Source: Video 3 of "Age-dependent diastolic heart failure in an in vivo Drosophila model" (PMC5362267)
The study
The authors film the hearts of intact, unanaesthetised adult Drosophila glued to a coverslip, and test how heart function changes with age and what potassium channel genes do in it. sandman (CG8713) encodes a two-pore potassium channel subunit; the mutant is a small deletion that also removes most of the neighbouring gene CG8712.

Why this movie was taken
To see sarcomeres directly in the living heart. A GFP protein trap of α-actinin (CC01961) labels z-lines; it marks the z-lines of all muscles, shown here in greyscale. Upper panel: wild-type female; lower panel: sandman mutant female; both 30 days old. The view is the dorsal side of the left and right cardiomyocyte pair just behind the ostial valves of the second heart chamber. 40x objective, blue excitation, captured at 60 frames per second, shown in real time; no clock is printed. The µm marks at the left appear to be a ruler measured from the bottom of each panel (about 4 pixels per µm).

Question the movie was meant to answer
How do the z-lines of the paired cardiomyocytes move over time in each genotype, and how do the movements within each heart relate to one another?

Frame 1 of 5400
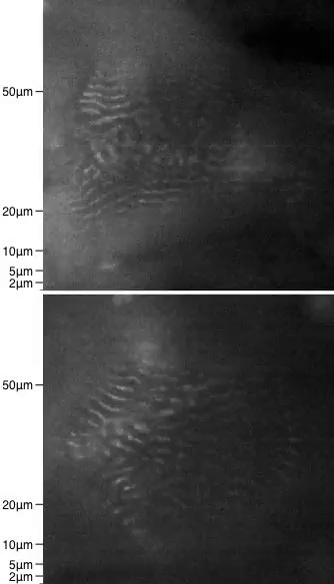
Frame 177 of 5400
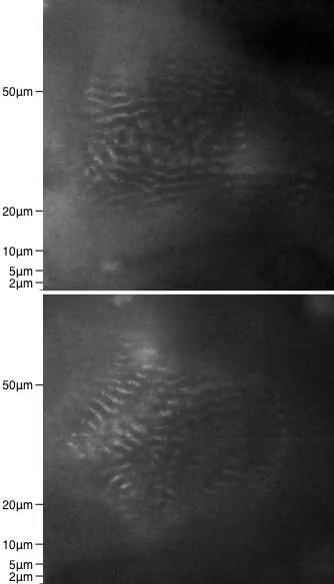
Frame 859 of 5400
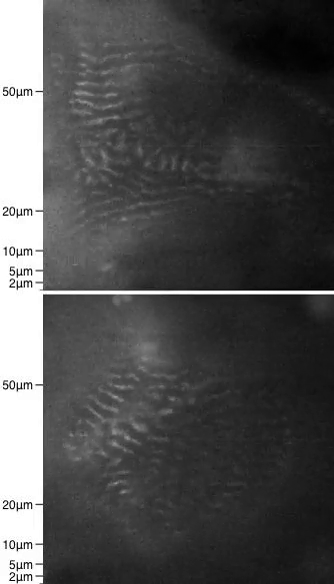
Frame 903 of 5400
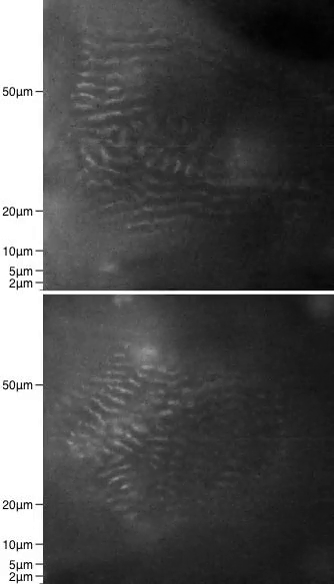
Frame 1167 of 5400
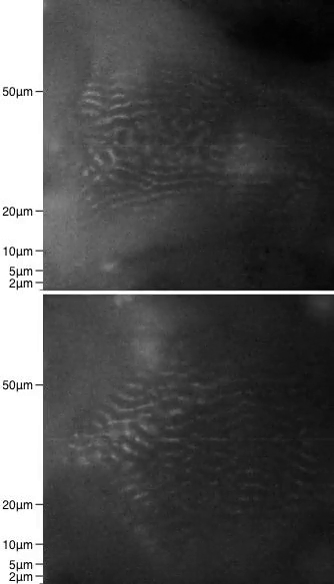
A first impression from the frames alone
The mutant heart repeats a slow cycle: open rest, fading beats, contracted hold, abrupt release. Seen: eight open rests begin about 8-13 s apart. Each is followed by a run of shared beats with shrinking re-extension, then by a hold of about 2-8 s that ends within a fraction of a second. Wild type pauses but has no such sequence. Inference: a cumulative variable, such as calcium load, membrane potential or an ion gradient, builds during beats and resets at rest. This is closer to a bursting oscillator than to random arrhythmia or uniformly slow relaxation. Established knowledge: potassium leak stabilises resting potential, so its loss could plausibly allow such bistability, but the deletion also removes most of CG8712.

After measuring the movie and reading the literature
Mutant fly heart repeatedly seizes, releases and restarts
In this one 30-day sandman-mutant fly, the heart opens fully about every 8-13 seconds, restarts with coordinated beats that shrink within about 2-3 seconds into a clenched, poorly coordinated quiver, and later snaps open again; openings shorter than about 0.6 s did not restart the large beats.

The tests that would show the mechanism (voltage, calcium, hearts without nerve input, more 30-day mutants) cannot be run on these files. What follows is a pattern in one fly.

A fly heart normally squeezes and re-opens several times a second. In this sandman mutant the squeeze repeatedly fails to let go, in a clear order. Matching frames to the open posture recovers the reader's eight rests, 7.8-13.4 s apart and lasting 0.9-3.2 s, plus three brief openings the reader did not list. All eight open within one 0.15-s sample. In seven of seven cycles that can be followed, the restarted beats fade and the two cells move less together: their correlation falls from 0.33-0.82 to between -0.21 and 0.44. So the "hold" is a shortened heart still quivering, though weak motion may exaggerate the loss of coordination. Beats are aliased at this sampling, so I use envelopes and same-frame comparisons. In wild type, one of four testable intervals fades and two short clenched spells occur, so the contrast is strong but not absolute.

Is something being reset? The best evidence is that full-sized beats follow eight of eight rests of at least 0.9 s and none of three openings of 0.6 s or less, whichever window is used; wild-type beats are full-sized after short and long openings alike. I chose this comparison after seeing the data, and among the long rests extra length buys nothing clear, so it suggests a threshold, not a graded refill. Two of the three brief openings still left small coordinated motion. Other signs of accumulation failed or were fragile: motion does not change consistently before release, and the link between closed time and next rest depends on which openings are counted. The intervals are more regular than chance but not clock-like. A recovery variable is the leading account; ordinary pauses in nerve or pacemaker drive are a serious rival for the timing.

The paper reports dyssynchronous extended systoles, and Figure 6D plots one fade into a hold. It does not show release, rest, repetition or the failed restarts; its other statistics discard order. Its cardiomyocyte rescue largely answers the CG8712 concern. KCNQ and sei mutant fly hearts already show action-potential bursts underlying fibrillatory contraction, about 1.3 s long in KCNQ. This is a slower, new case of that known kind.

Two 50-day mutants filmed for 20 s each do not show the cycle. The authors' other three 30-day mutant recordings would settle whether it repeats.

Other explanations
1. Extrinsic pacing: intact hearts pause and reverse (Video 1 legend), and the paper cites neural input. Rests could be ordinary pauses of drive, with a mutant that cannot relax while driven. For: wild type also pauses; release is abrupt. Against, weakly: wild-type long rests are shorter and less regular (CV 0.60 against 0.32); brief mutant openings return straight to the hold. A brief opening might instead be one incomplete gap in drive, which would remove the recovery argument. About 30%; a mixture with the best account is possible.

2. Irregular arrhythmia with refractoriness and no slow variable. For: CV 0.32, few intervals, P only 0.028 with a refractory period. Against: 7 of 7 fades, 8 of 8 against 0 of 3 restarts. About 10%.

3. Artefact (focus, body movement, bleaching, splicing). Against: z-line geometry changes, no duplicate frames, repeated reversals, different behaviour in the wild-type panel. Some posture shifts (50-52.5, 57-58 s) may be body movement. Under 3%.

4. Neighbouring chamber or body-wall pull opening the chamber. One chamber in view, so not excluded. About 5%.

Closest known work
PMC5362267 (source, opened): same movie; reports the dyssynchronous hold and plots one fade into it. Left as new: repetition every 8-13 s, one-sample release, and no large-beat restart after brief openings.

PMC5459509 (opened), nearest outside paper: sei and KCNQ potassium-channel mutant fly hearts fire bursts of action potentials from a rest near -40 mV; KCNQ bursts average 7.9 peaks and 1.34 s; peaks match wall movement 1:1 and underlie fibrillatory contraction. Same: loss of a potassium current turns single beats into bursts separated by rest, with voltage recorded. Differs: other channels, dissected hearts, bursts about 1 s rather than 6-11 s closed epochs; passages read do not describe loss of synchrony between cells or dependence on rest length.

PMC10984821 (opened in part): BK (slo) loss gives slow, fibrillatory hearts; no slow cycle in passages read.

PMC8198068 (abstract only): sodium modulates modelled pacemaking; a lead only.

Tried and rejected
FFT sarcomere spacing in mutant blocks: noisy, wrong peaks.
Rigid displacement: saturates when open.
Brightness or PC1 alone: mixes focus and posture.
Change in motion before release: none consistent.
Rest length against next closed epoch: not significant. Closed epoch against next rest: fragile.
Graded effect of rest length among long rests: not evident.
Full-rate frames: not available.
Searches on heart reversal and cyclic bursting: nothing on point.

